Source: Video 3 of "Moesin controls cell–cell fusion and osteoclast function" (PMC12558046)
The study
The authors study how osteoclasts, the multinucleated cells that resorb bone, form from single precursor cells and how they work. They examine the actin cytoskeleton, its link to the plasma membrane through ERM proteins, and tunneling nanotubes (F-actin-containing bridges between cells), in human and mouse osteoclasts and in mice.

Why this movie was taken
It is part of the basic description of human osteoclast cultures, one of three similar movies, with no knockdown or drug mentioned. The cells are blood monocytes from healthy donors, differentiated with M-CSF and RANKL; the day of differentiation is not stated for this movie. It is a single panel of transmitted-light (DIC) images from a confocal microscope, with no fluorescent marker, so grey levels show relief and not a protein. One image every 5 min; the printed clock (hours:minutes) runs from 00:00 to 11:10. No scale is given for the movie.

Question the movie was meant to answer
How do the cells, their extensions and their contacts with neighbours change over time, and do any cells become one?

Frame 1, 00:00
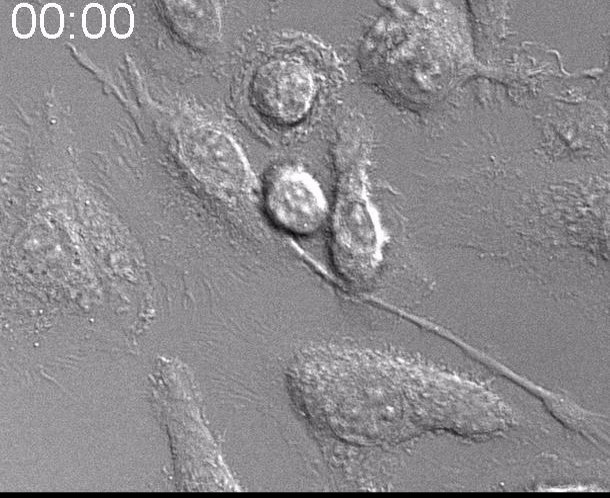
These are human blood monocytes being turned into osteoclasts: M-CSF keeps the precursors alive and RANKL switches on the osteoclast program, including the machinery that lets neighbours merge into multinucleated bone-resorbing cells. Fusion requires precursors to find each other, adhere, bring their membranes together and open a pore. In other work, actin-rich protrusions and tunneling nanotubes help bridge cells beforehand, with ERM proteins tying cortical actin to the membrane. The movie asks which contacts persist and whether any end in one shared cell.

At the start the culture is a mix of separate cells in different adhesion states. Some are spread thin with ruffled or fringed margins, some are elongated and probably polarised for migration, and a compact, rounded cell, standing tall in DIC relief, sits between two elongated neighbours, close enough to touch both. A long, smooth process runs from beside this trio to a widened, branching part many cell-widths away. It could be a nanotube-like bridge or one cell's drawn-out extension; without an actin label, or a view of both ends, I can't tell. Nearness isn't fusion either: the three cells still have distinct outlines, and nuclei can't be counted reliably here.

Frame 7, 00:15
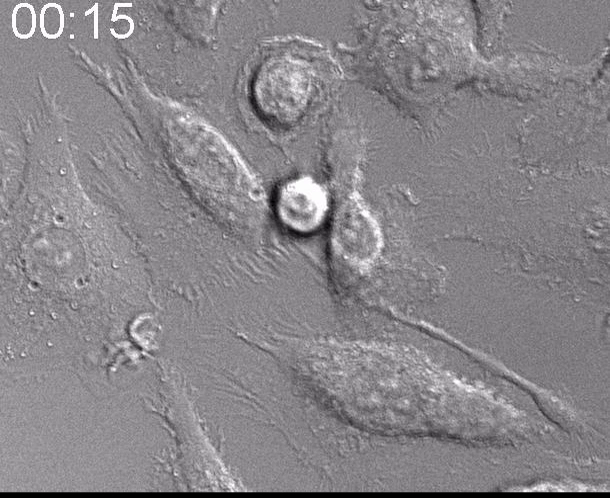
The rounded cell in the trio is pulling in its footprint while its neighbours keep remodelling theirs. Over 15 minutes it becomes smaller and stands in sharper relief, probably because its adhesions are loosening and cortical actomyosin is tightening. That could precede migration, fusion or death, and its closed outline shows no merging yet. The elongated neighbour beside it pushes a thin, ruffled sheet out from its far side, as expected from branched-actin assembly at a leading edge. The large spread cell curls up a ruffle at its margin that changes shape within 5 minutes, and the big cell below the trio draws out a pointed protrusion.

The long process keeps its thick distal part, but the stretch beneath the rounded cell fades, and it now appears to join the base of the elongated neighbour. Its far end tapers into fine strands, with no partner cell in view. This favours a cell extension or tail over a nanotube bridge, though a focus shift could contribute to the fading.

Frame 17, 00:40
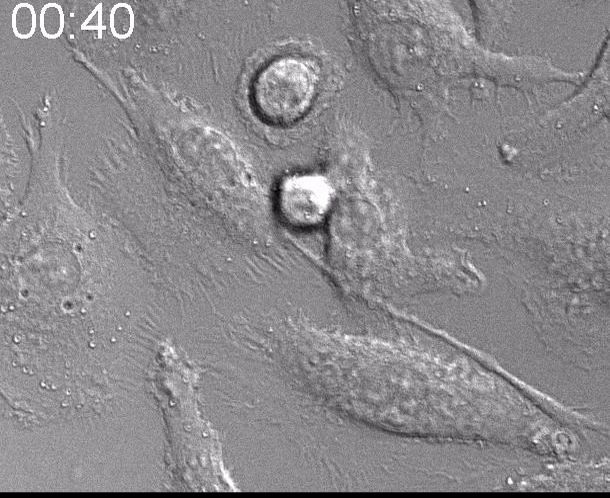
The rounded cell is now pressing against its elongated neighbour without having merged. Its circular outline becomes squarer, flattened on the contact side, with small surface bumps around 00:35 that suggest cortical remodelling or mild blebbing. A sharp boundary still separates the two, so this is close apposition, perhaps adhesion, and not visible fusion. That neighbour meanwhile spreads: its body thins until the nuclear outline shows, and its far-side sheet narrows into a protrusion with a ruffled tip, probably driven by branched actin.

The large cell below withdraws its pointed end and protrudes at the opposite one, where at 00:30 its ruffling front sweeps onto the widened distal part of the long process; by 00:40 the ruffle has curled up beside it. This is the first contact I see between that cell and the process, and it is brief.

The stretch of the long process beneath the rounded cell is visible again, running past the neighbour's base toward the other elongated cell. This weakens my earlier view that it begins at that base; its owner is unresolved. Its widened part shifts outward and its end leaves the view, so a further partner there can't be excluded.

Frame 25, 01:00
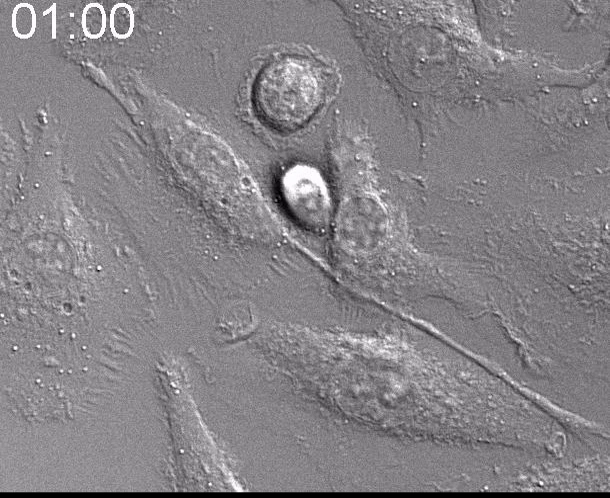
The other elongated neighbour now looks like the owner of the long process: from 00:50 its body narrows into the strand without a visible break, its margin running straight into it. That makes a drawn-out extension of this cell more likely than a nanotube, although the far end is still out of view and could touch another cell.

The compact cell, squarish at 00:40, becomes a teardrop whose narrow end points into the cleft between its neighbours. Local adhesion with cortical tension could pull it into this shape, or it may be starting to polarise. Its boundary remains sharp, so there is still no visible fusion.

The cell it touches flattens further, exposing its nucleus, and sends a thin sheet outward to a long, ruffled tip, probably through branched-actin growth. The large cell below ruffles strongly at its far end around 00:45–00:50, when ruffled folds lie on both sides of the outer part of the long process, then mainly at the opposite end, where a cup-shaped ruffle forms by 01:00. Its two ends seem to be competing for protrusion, and its touch on the process doesn't hold.

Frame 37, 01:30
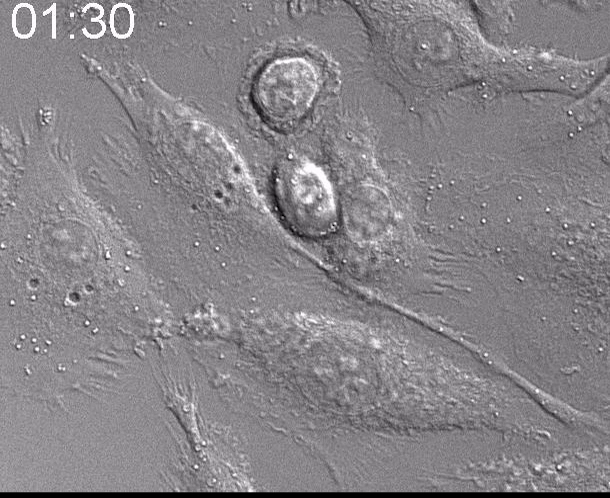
The large cell below the trio now protrudes mainly at one end: ruffles fold and re-form repeatedly at the end facing the spread cell and carry that end forward, while its opposite end loses its ruffle and thins. By 01:25–01:30 its ruffling front meets a corner the spread cell has extended toward it. Branched actin probably drives this search and contact. Both cells keep separate bodies, so I see contact only, with no evidence of fusion. The elongated cell below them draws its tip back, leaving fine strands toward the meeting point, probably retraction fibres.

The compact cell's teardrop shape was transient: it rounds by 01:10–01:15, then enlarges and loses relief, revealing internal detail. It is probably re-spreading, which argues against imminent death, and a sharp boundary still separates it from its neighbour. That neighbour pulls in its long outward sheet, leaving short parallel strands at its edge. The long process persists, still continuous with the other elongated cell.

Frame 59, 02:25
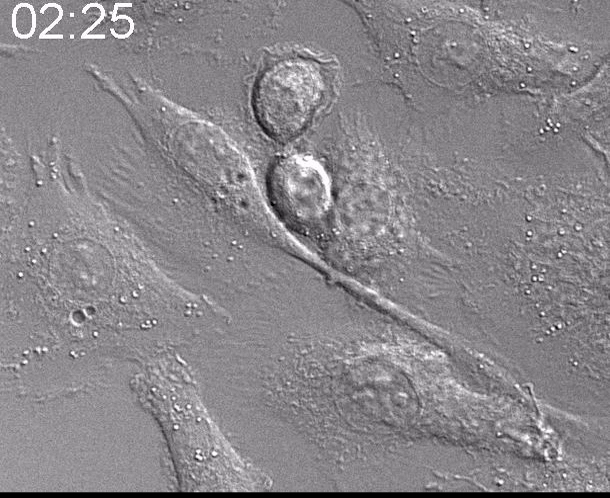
The meeting between the large cell and the spread cell ends without fusion. They stay in contact until about 01:55, then part by 02:05, the large cell withdrawing its front while the spread cell's corner ruffles briefly and thins to a point. By 02:15–02:25 the large cell ruffles strongly at its opposite end, with folds reaching the side of the long process, so its contact with that process is renewed. Contact-triggered repolarisation, with Rac-driven actin assembly moving to the far end, could explain the switch, but so could spontaneous alternation between its two ends. The elongated cell below re-advances with a broad, ruffled front.

A second rounded cell, ringed by a thin sheet, elongates and points toward the compact cell, reaching it or nearly so while its sheet ruffles on the far side. The compact cell tightens again and tapers into the cleft; outlines remain distinct. The long process thickens, and its outer part flattens and widens, probably as cytoplasm enters it, further favouring a cell extension over a nanotube.

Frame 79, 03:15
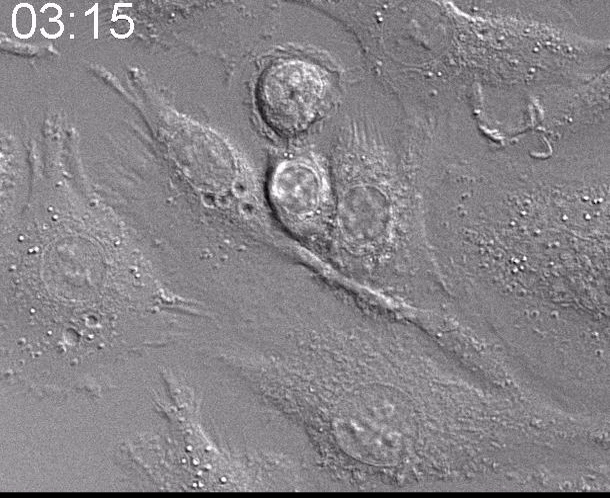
The elongated neighbour is flattening the outer half of its long process against the large cell. The large cell keeps ruffling at its far end through 02:50 and, by 02:55–03:00, also along the flank that faces the process, so the two touch along a broad stretch. By 03:05 the outer half of the process has changed from a raised cord into a low granular band lying along that flank, and the inner cord gains a fringed margin, probably through new adhesions and small actin protrusions. This favours a cell extension over a nanotube: nanotubes of human macrophages, even thick ones, are described as running above the substrate (PMC7173963).

The large cell then quiets and spreads into a thin sheet with an exposed nucleus, as if shifting from local protrusion to broad adhesion. A faint edge still separates it from the band at 03:15; overlap can't be told from adhesion here, and I see no evidence of fusion.

The compact cell alternates between tightening and spreading, so its rounding is reversible. The second rounded cell loses its pointed end, suggesting its approach has stalled. The lower elongated cell retracts to fine strands. Curled ruffles near the upper spread cell probably rise from a thin lamella whose owner is unclear.

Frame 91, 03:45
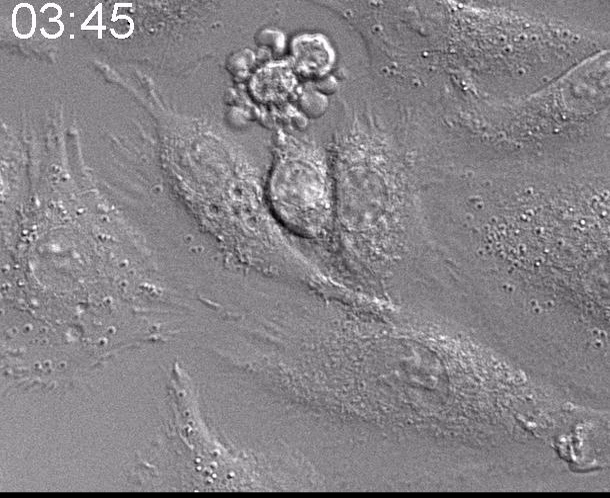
The second rounded cell is dying, most likely by apoptosis. It draws in much of its thin surrounding sheet and rounds up by 03:25, then within 5 minutes shrinks and breaks into blebs that enlarge around the body. In other cells, caspase-activated ROCK drives such blebbing through actomyosin contraction, as membrane lifts off the cortex. Its stalled approach was therefore probably early detachment, not a failed fusion attempt. The compact cell keeps an intact nucleus and re-spreads; at 03:45 its narrow tip reaches the blebs. This might begin debris uptake, but no engulfment is visible.

The contact between the long process and the large cell is being remodelled. From 03:20 the raised cord ends short of its granular outer band, with only a thin, smooth sheet between them, and by 03:35–03:40 the band can no longer be told from the large cell's flank. Either the outer cytoplasm has passed into the large cell, an early sign of fusion, or the large cell's margin has covered that stretch while the process retracts; DIC can't decide. The shortened cord abuts the flank, its tip fringed at 03:45, while the neighbour's body broadens, probably refilled by cytoplasm. The large cell shifts its nucleus toward this contact and ruffles again at its far end.

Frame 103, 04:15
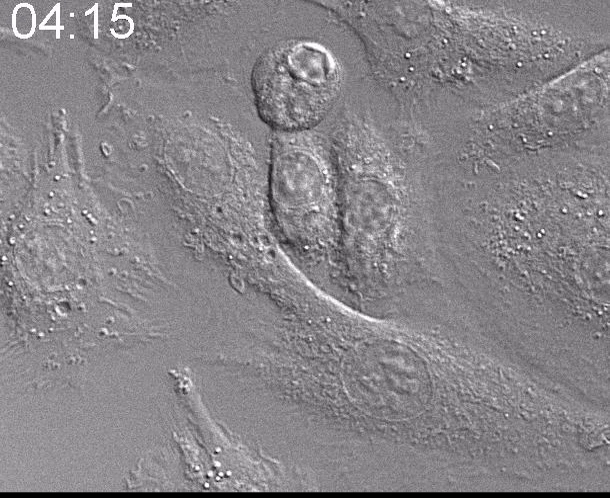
The elongated neighbour and the large cell have probably fused or are fusing. At 03:45 the neighbour's process still ended in a fringed tip against the large cell; by 03:50 that tip is gone, and one smooth concave margin runs from cell to cell. By 04:15 the neck between them is wider and granular, with no visible boundary, as expected if a fusion pore opened and cortical tension pulled the shared edge taut. The large cell's nucleus shifts toward the junction, and the neighbour withdraws its opposite tail. Close overlap could hide an intact membrane, and cytoplasmic mixing isn't measured. The long process probably supplied the fusing contact; in other time-lapse recordings of human osteoclasts, fusion at the tip of a tube-like extension made up about 7% of events, with broad contacts and phagocytic-cup-like contacts far commoner (PMC6221100).

The dying cell stops blebbing by 03:55, its blebs collapsing into a smooth, granular, swollen body with a refractile inclusion, wider than the cell was before it blebbed. This probably marks loss of contractility and early secondary necrosis. The compact cell lengthens and broadens its contact with the corpse, but doesn't engulf it; its boundaries with both living neighbours stay sharp.

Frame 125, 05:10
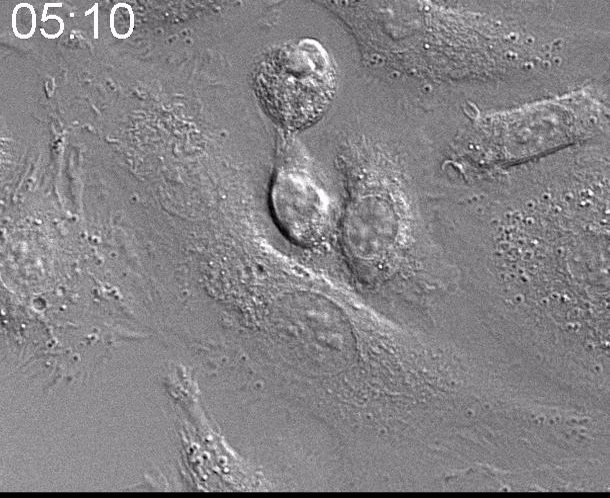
The joined pair increasingly behaves as one cell, strengthening the case for fusion. Its neck fills out: the taut concave margin straightens and softens by 04:40, and granular cytoplasm runs without a visible boundary between the two nuclei. Small vacuoles in the neck shift toward the large cell's nucleus, while that nucleus moves toward the neck. The large cell's far end thins, leaving fine strands. A widening fusion pore, followed by a shared cytoskeleton gathering the contents, probably explains this; in other syncytia, microtubules and motors cluster nuclei. Without a cytoplasmic tracer, overlap isn't fully excluded.

The compact cell pulls back from the corpse. Their broad contact narrows after 04:40 to a thin stalk by 05:00, and the cell body rounds up in strong relief by 05:10, probably through cortical contraction against a remaining adhesion. This weakens my suggestion of debris uptake. It remains outside the fused pair with a sharp border, so fusion appears selective despite close contact. The corpse becomes coarser and granular, consistent with continuing breakdown.

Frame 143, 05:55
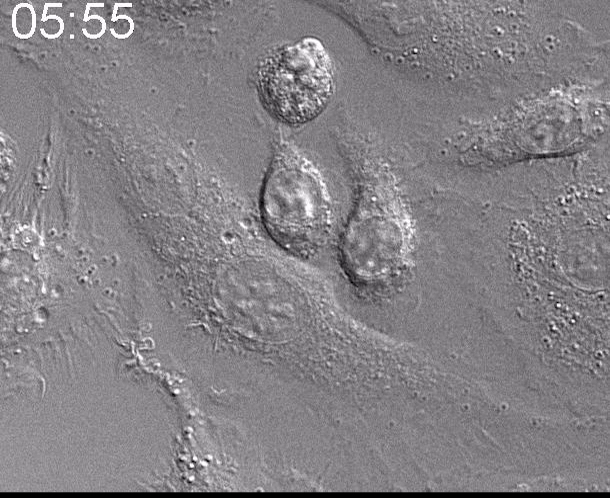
The joined cell now behaves as one polarised unit, further supporting fusion. Its far end, beyond the upper nucleus, ruffles and advances from about 05:25, then draws out by 05:55 into a long, smooth-edged extension, while the opposite end stays a thin tail. The large lower nucleus moves steadily up into the former neck, closing on the fainter upper one and cutting their spacing by about a fifth, with granular cytoplasm continuous around both. A shared cytoskeleton probably tows the nucleus, and branched actin drives the front. The taut ridge facing the compact cell fades, probably as tension eases or the cell flattens.

The compact cell settles down again into a teardrop; its stalk to the corpse thins to fine strands, and its broad end presses on the fused cell with a sharp border. The separate elongated neighbour rounds its body over a tapering tail by 05:30, probably by contraction, and touches the compact cell only briefly.

Beyond the lower elongated cell's tip a beaded, folded strand appears by 05:55 that wasn't there five minutes earlier, reaching toward the spread cell. Such rapid folding suggests ruffling membrane, at that cell's tip or on a thin sheet beside it, and not a nanotube, since it ends on no clear partner.

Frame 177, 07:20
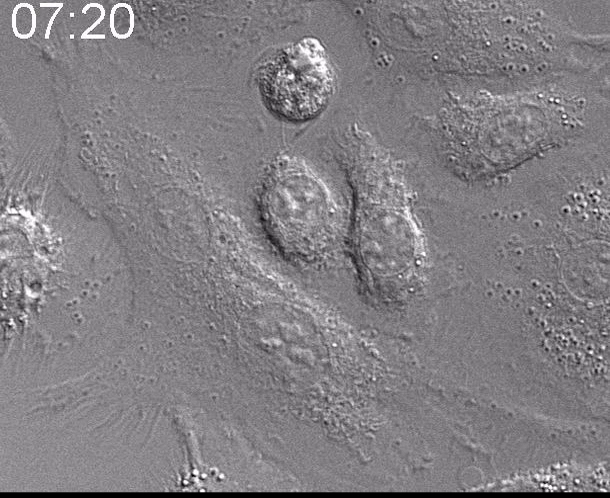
The joined cell keeps acting as a single unit, but its polarity is shifting again. Its nuclei draw closest around 06:40, at about half their 04:15 spacing; after 06:50 both move toward the former tail with the lower one ahead, so their convergence has stopped and they part slightly. Granular cytoplasm withdraws from the upper extension and fills the lower end, while the taut edge beneath the compact cell relaxes by 07:20. Coordinated movement fits a shared cytoskeleton and strengthens the case for fusion, though overlap remains possible.

The compact cell presses bumpy folds against the joined cell at 06:10–06:20, then rounds and separates from it by 06:50. That contact again fails to yield fusion. Short bridges instead link it to the separate elongated neighbour from 06:35 to 07:05, probably small adhesive protrusions. By 07:20 it re-spreads beside that neighbour, with their border still distinct. Only fine strands remain toward the corpse, which is little changed.

The spread cell contracts to a fringed body. The folds near the lower elongated cell's tip leave it by 06:05 and keep reshaping as they move outward until about 06:40, after which a thin sheet with a smooth edge lies behind them. They were therefore probably the ruffling front of a thin lamella, whose owner is unclear.

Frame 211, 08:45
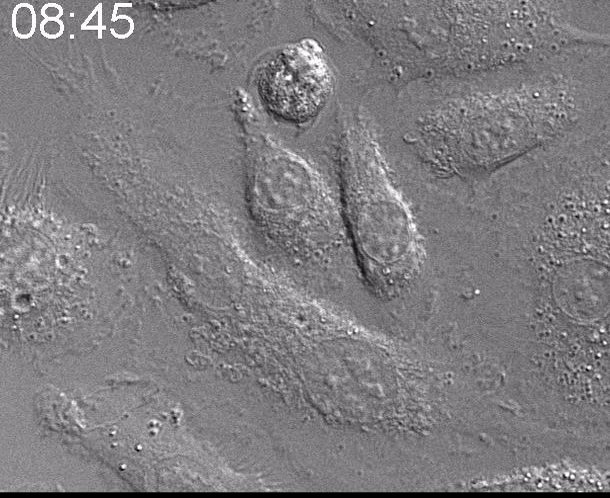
The joined cell now migrates as one body toward its former tail, the strongest behavioural support yet for fusion. Both nuclei travel that way together, the lower one faster, so their spacing widens by about a fifth, and granular cytoplasm fills the leading end, while the upper extension thins and leaves fine strands, probably retraction fibres. A shared cytoskeleton probably carries the nuclei while rear adhesions release. The margin facing the compact cell, which had relaxed, sharpens again from 07:45, probably through renewed cortical tension.

The compact cell sends a process toward the corpse by 07:35, broadens it alongside by 08:00, then narrows it to a knobby tip by 08:45. This renewed probing brings no visible engulfment, and the corpse barely changes. The compact cell and the separate elongated neighbour touch along a narrow stretch, but their border stays distinct.

The lower elongated cell advances again, with a curled ruffle at 08:15 widening into a thin sheet by 08:45, probably through branched actin. The contracted, fringed cell flanking the joined cell re-spreads, so its contraction was reversible.

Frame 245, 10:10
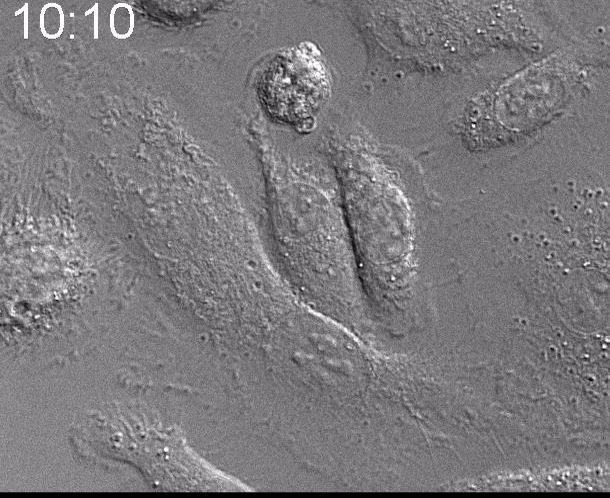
The joined cell's polarity has reversed again. From about 08:55, granular cytoplasm refills and broadens its upper end, while the opposite end thins into a tail with fine strands, so the migration I described toward that side was short-lived. Both nuclei shift back, the upper one farther, so their spacing widens once more. The movement still fits one shared body, probably with competing protrusive fronts, but overlap isn't excluded. Its margin facing the compact cell becomes a taut, concave ridge.

The compact cell sends a broad, flattening front into the gap below it, with a small ruffle at 09:00, and reaches that ridge by 09:55. By 10:10 it lies between the joined cell and the elongated neighbour. This probing, probably driven by branched actin, renews contact with both, but their borders remain distinct and no fusion is visible. Its nucleus moves away from the corpse, while a thin process remains there without engulfing it.

The elongated neighbour broadens with a thin, ruffled far-side sheet. The cell beyond it contracts by 09:40, then partly re-spreads.

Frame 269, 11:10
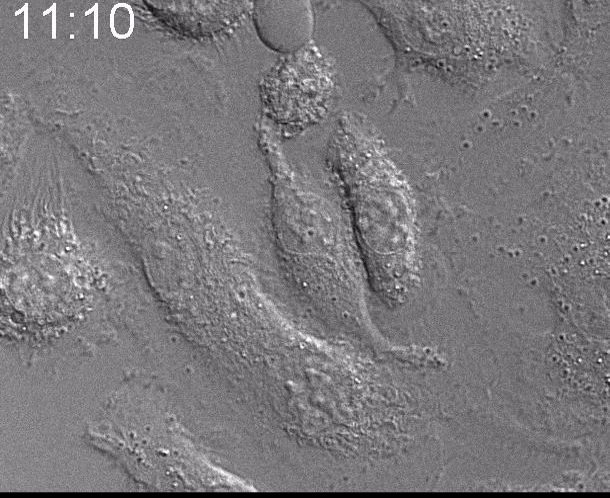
The corpse enters a later stage of breakdown. From 10:40 it puts out smooth, clear blisters that become one large balloon by 11:00, while its body flattens in relief. This resembles the osmotic swelling of advancing secondary necrosis, unlike the earlier contractile blebbing; in mouse macrophages, blebbing progressed to such ballooning when caspase-3 cleaved DFNA5 (gasdermin E) (PMC5216131). A balloon needs a membrane that still holds fluid, and without a dye the moment of rupture can't be dated. The compact cell still touches the corpse without engulfing it.

The joined cell reverses polarity once more: its upper end narrows, its lower tail withdraws, and both nuclei move that way as granular cytoplasm fills a rounded, ruffled lower end. Its taut margin softens after 10:50. This again suits one body with a shared cytoskeleton.

The compact cell narrows its broad front by 10:30 into a process that lengthens past the joined cell's margin to a knobby tip, probably actin-driven probing. It has a free end, so it isn't a nanotube bridge. The elongated neighbour slims, opening a gap between their lower ends.

The movie ends with one probable fusion, while the compact cell's repeated contacts have produced none.

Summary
Monocyte-derived precursors become osteoclasts by migrating, probing neighbours and occasionally fusing. Here, ruffles and extensions, probably built by branched actin, repeatedly make contacts that mostly break. The large cell and spread cell touch around 01:25–01:55, then part. One elongated cell keeps a long process, initially possibly a nanotube but later continuous with its body. The large cell's ruffles brush this process at 00:30 and 00:50, reach it again from about 02:15, and lie along it by 03:00. Its outer half then flattens into a granular band, which by 03:35–03:40 can't be told from the large cell's flank. Between 03:45 and 04:15 the remaining tip disappears into a widening granular neck, probably marking fusion. The two nuclei approach to about half their 04:15 spacing by 06:40, then part again while the joined body extends, retracts and reverses polarity several times, presumably through a shared cytoskeleton.

A second rounded cell shrinks and blebs at 03:25–03:45, probably in apoptosis, then swells by 03:55; its corpse persists and balloons after 10:40, suggesting advancing secondary necrosis. The compact cell repeatedly rounds, re-spreads and touches its neighbours and the corpse, but neither fuses nor visibly engulfs.

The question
The movie answers this partly. It clearly shows extensions and contacts changing within minutes: the long process at 00:00 and 01:30 has become a short, fringed contact by 03:45. Two cells probably become one: clearly separate until about 03:15, with an ambiguous contact at 03:20–03:45, joined without a visible boundary at 04:15, and still one body with two nuclei at 07:20 and 11:10. Hours of coordinated movement support fusion, but DIC cannot exclude close overlap, show cytoplasmic mixing or time the first pore. The compact cell does not fuse, keeping a sharp border from 00:00 to 11:10. No tunneling nanotube can be identified, because actin is unlabelled and the long process is better explained as a cell extension; even so, it probably made the contact that led to fusion.

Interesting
1. Fusion appears selective. The compact cell contacts neighbours again and again over 11 hours without merging, while the elongated and large cells join after more than three hours of intermittent touches and nearly an hour of continuous contact. It may lack fusion competence or a partner signal; earlier work on osteoclast cultures also argues that partners are chosen by their differences (PMC4048669). I am confident that no fusion is visible, unsure of the cause. Mixing differently labelled precursors, with live reporters of DC-STAMP and exposed phosphatidylserine, could test this.

2. The corpse remains for over seven hours, despite the compact cell's contact. Differentiating precursors may clear dead cells poorly, or this corpse may lack "eat-me" signals. Persistence is clear; the cause is a guess. Annexin V, a membrane-impermeant dye and fed apoptotic targets could separate these.

3. The joined cell reverses polarity several times, and its nuclei approach and then separate again instead of clustering. Fusion may leave two competing fronts before cytoskeletal integration. I am fairly sure of the reversals, less of the explanation. Actin, microtubule and centrosome reporters, compared with unfused cells, would test it.

